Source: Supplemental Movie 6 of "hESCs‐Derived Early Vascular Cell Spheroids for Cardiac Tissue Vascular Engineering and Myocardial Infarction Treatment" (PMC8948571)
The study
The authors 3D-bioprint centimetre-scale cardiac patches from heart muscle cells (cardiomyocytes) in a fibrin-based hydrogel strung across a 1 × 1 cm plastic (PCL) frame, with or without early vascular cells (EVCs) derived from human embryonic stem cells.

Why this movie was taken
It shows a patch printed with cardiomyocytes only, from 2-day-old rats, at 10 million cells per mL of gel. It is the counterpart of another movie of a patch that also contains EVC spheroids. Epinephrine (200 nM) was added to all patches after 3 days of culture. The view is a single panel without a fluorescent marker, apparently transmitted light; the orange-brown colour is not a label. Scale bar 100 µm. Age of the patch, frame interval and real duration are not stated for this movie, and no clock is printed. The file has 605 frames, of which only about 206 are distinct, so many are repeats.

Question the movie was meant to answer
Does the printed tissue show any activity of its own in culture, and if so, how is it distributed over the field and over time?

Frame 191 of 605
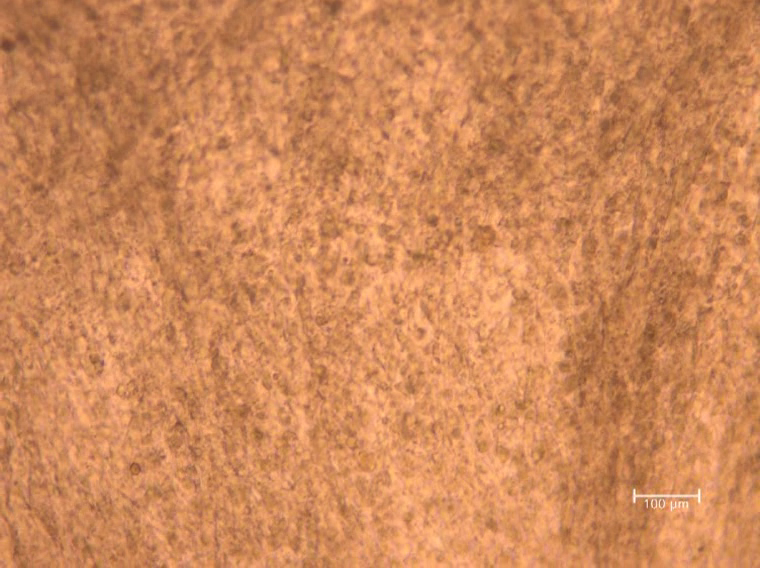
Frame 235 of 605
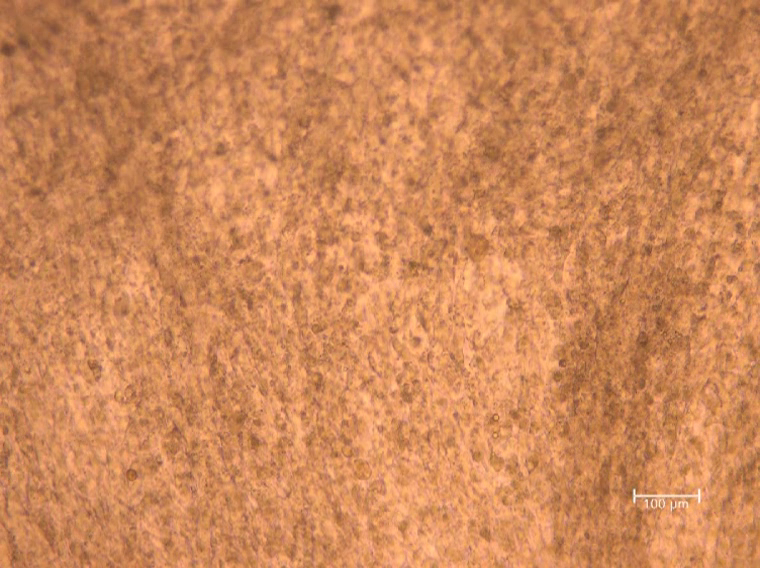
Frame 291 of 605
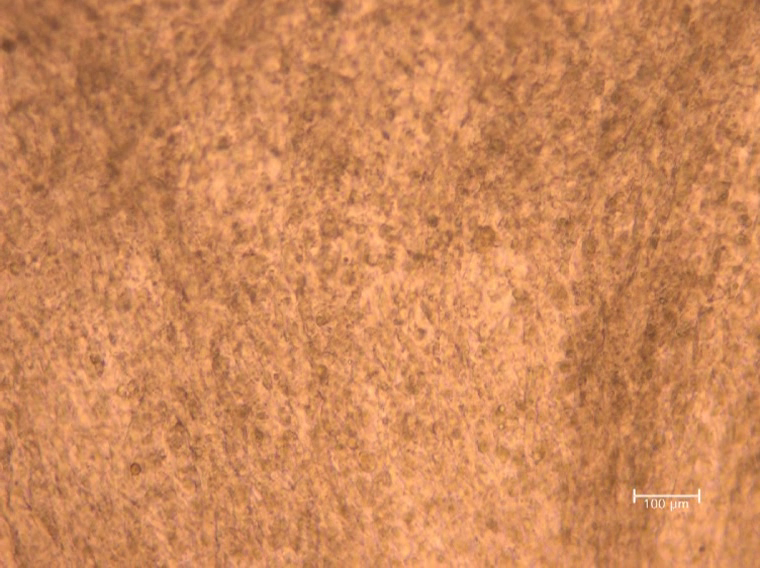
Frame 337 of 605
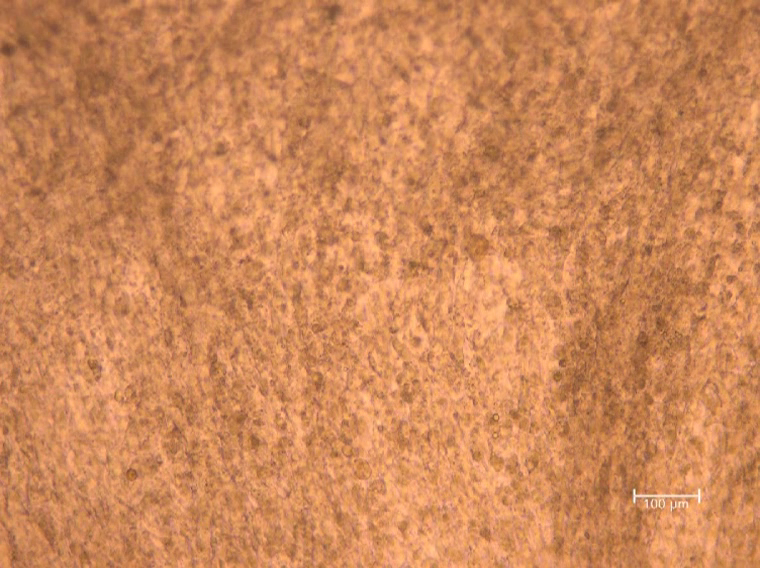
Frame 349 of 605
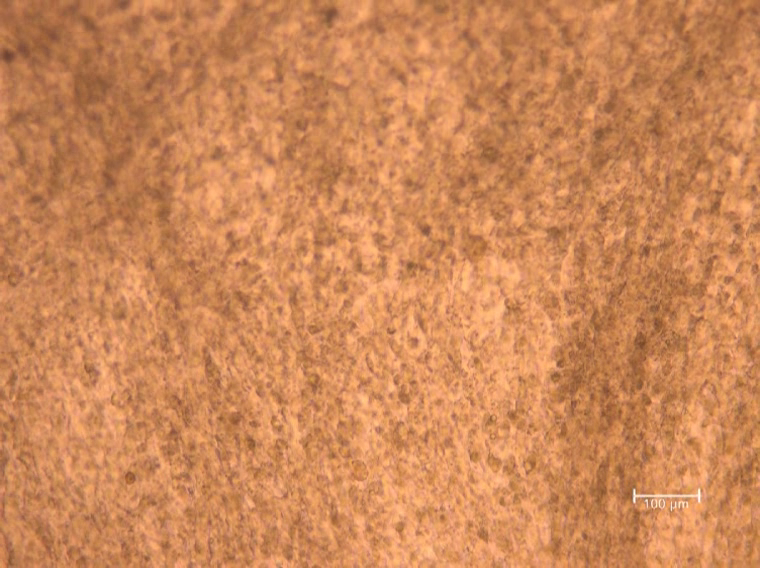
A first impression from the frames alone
The pause after a single beat is as long as the pause after a pair. Seen: pauses after pairs are 65, 65 and 78 frames (191 to 256, 292 to 357, 391 to 469). After the unpaired beat at 469 the next stroke also takes 71. This weakens the earlier suggestion that pacemaking cells need extra recovery after a rapid follow-on beat, since a lone beat is followed by the same wait. Inference: a slow primary pacemaker may be reset by every beat and escape about 65-78 frames later, with the close follower added by another mechanism.

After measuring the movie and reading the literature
A lone heartbeat also precedes a long pause
In a film of a printed rat heart-muscle patch, the single unpaired beat was followed by a wait about as long as those after three close pairs, but that one beat started unusually slowly and other waits in the film are shorter, so the timing does not show a fixed slow pacemaker.

The test that would decide this, many lone beats or paced singles and doubles, cannot be run: the film holds one lone beat. What can be said is narrow.

The patch contracts across the whole field, each beat having a first stroke, a larger stroke the other way, then relaxation. Tracking confirms the reader's intervals: 65, 65 and 78 frames after three pairs and 72 after the lone beat. By onset these are 69, 70, 78.5 and 79. No follower is hidden after frame 469. The one lone beat was not followed by a shorter wait.

The mechanism proposed goes further than the film allows. Before the reader's window, a run of at least three close beats is followed by a wait of only 52 frames by onset. After the last pair, motion is rising again at 605, suggesting about 55 if it becomes a beat. This speaks against recovery growing with the number of rapid beats, as the reader says, but also against a fixed escape of 65-78 frames. A drifting escape time, or a faster pacemaker with skipped beats, remains possible.

The lone beat is also not an ordinary pair leader. Its first stroke is slower than that of all six fast-starting beats in 35 of 35 tiles, and slower than all five slow-starting ones on average. Its first-stroke field lies near the slow starters (0.24, where slow is 0 and fast is 1). It came after full rest, while one fast starter came soon after another beat, so a short interval alone does not explain slow starts. Three measurements go against calling it a follower without its leader: its second stroke is timed like that of fast starters, early fields did not separate the groups, and start speed varies among the unpaired beats of Movie 7 as well. All fields are very alike. A second source or path of activation is therefore an untested possibility, which I put at 20% in its specific form.

None of three other movies opened has close pairs. The paper reports only unchanged beating and calcium frequency; Figure 3G and Figure S3 do not show this timing. Pauses between faster beats and shifting origins are known in neonatal rat and murine monolayers (PMC4452796; PMC9541716). What remains is a small new case of known irregular beating.

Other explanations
1. One slow pacemaker reset by every beat with 65-78 frame escape plus a separate follower mechanism (reader), about 20%. For: 4 of 4 waits in the reader's window. Against: wait of 52 after the earlier run and probably about 55 at the end; two fast starters 39.7 frames apart. A drifting escape time would rescue it and is not excluded.
2. One pacemaker of about 35 frames with skipped beats, about 15%. For: best period 35.4, coherence 0.77; Movie 7 has 1 gap of 7 about twice the others. Against: a model without a grid does as well in 32% (peaks) and 24% (onsets) of simulations; onsets prefer 25.5.
3. One source, with start speed set by incomplete recovery or mechanical state, about 10%. For: 5 of 5 slow starters come 10-15 frames after the previous peak. Against: the lone beat after full rest and beat 39.
4. Pause grows with number of close beats, about 5%. Against: the run of at least three gives the shortest complete wait and the lone beat the longest (1 each).
5. Held or dropped frames, about 5%. Against: the lone beat's second stroke and relaxation have ordinary speed, and its slow start spans several distinct frames. Without timestamps, dropped frames within pauses cannot be excluded.

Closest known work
Nearest: PMC4452796 (opened), neonatal rat cardiomyocyte monolayers. Same: several activation sites within one 30 s recording, occasional pauses between bursts of faster beats. Differs: 2D, no comparison of the pause after single and paired beats, in the passages read.
PMC9541716 (opened), murine monolayers on electrode arrays: short-interval sequences, long pauses, and an origin of activation that changes abruptly and often. Same: irregularity with shifting origin. Differs: species, 2D, electrical, no such comparison in the passages read.
PMC12900431 (opened): optogenetic phase resetting of human iPSC cardiomyocyte spheroids and modulated parasystole; a direct approach to the resetting question in another preparation.
PMC4332283 and PMC8178324: search openings only, not opened.
Left as new: only the description of this one lone beat and its wait in a printed patch.

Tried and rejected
Hidden 35-frame grid: not better than a two-interval model. Early-displacement field classes: rest frames misassigned for beats 391 and 574 in a check, corrected in a check, still noisy. Trough fields against a common rest drifted, so repeated with local baselines. Regional onset maps: near sampling limit, no propagation claim. Second-stroke timing crashed in a check and was rerun; it went against a pure follower identity for the lone beat. First tracking attempt failed on a library argument.

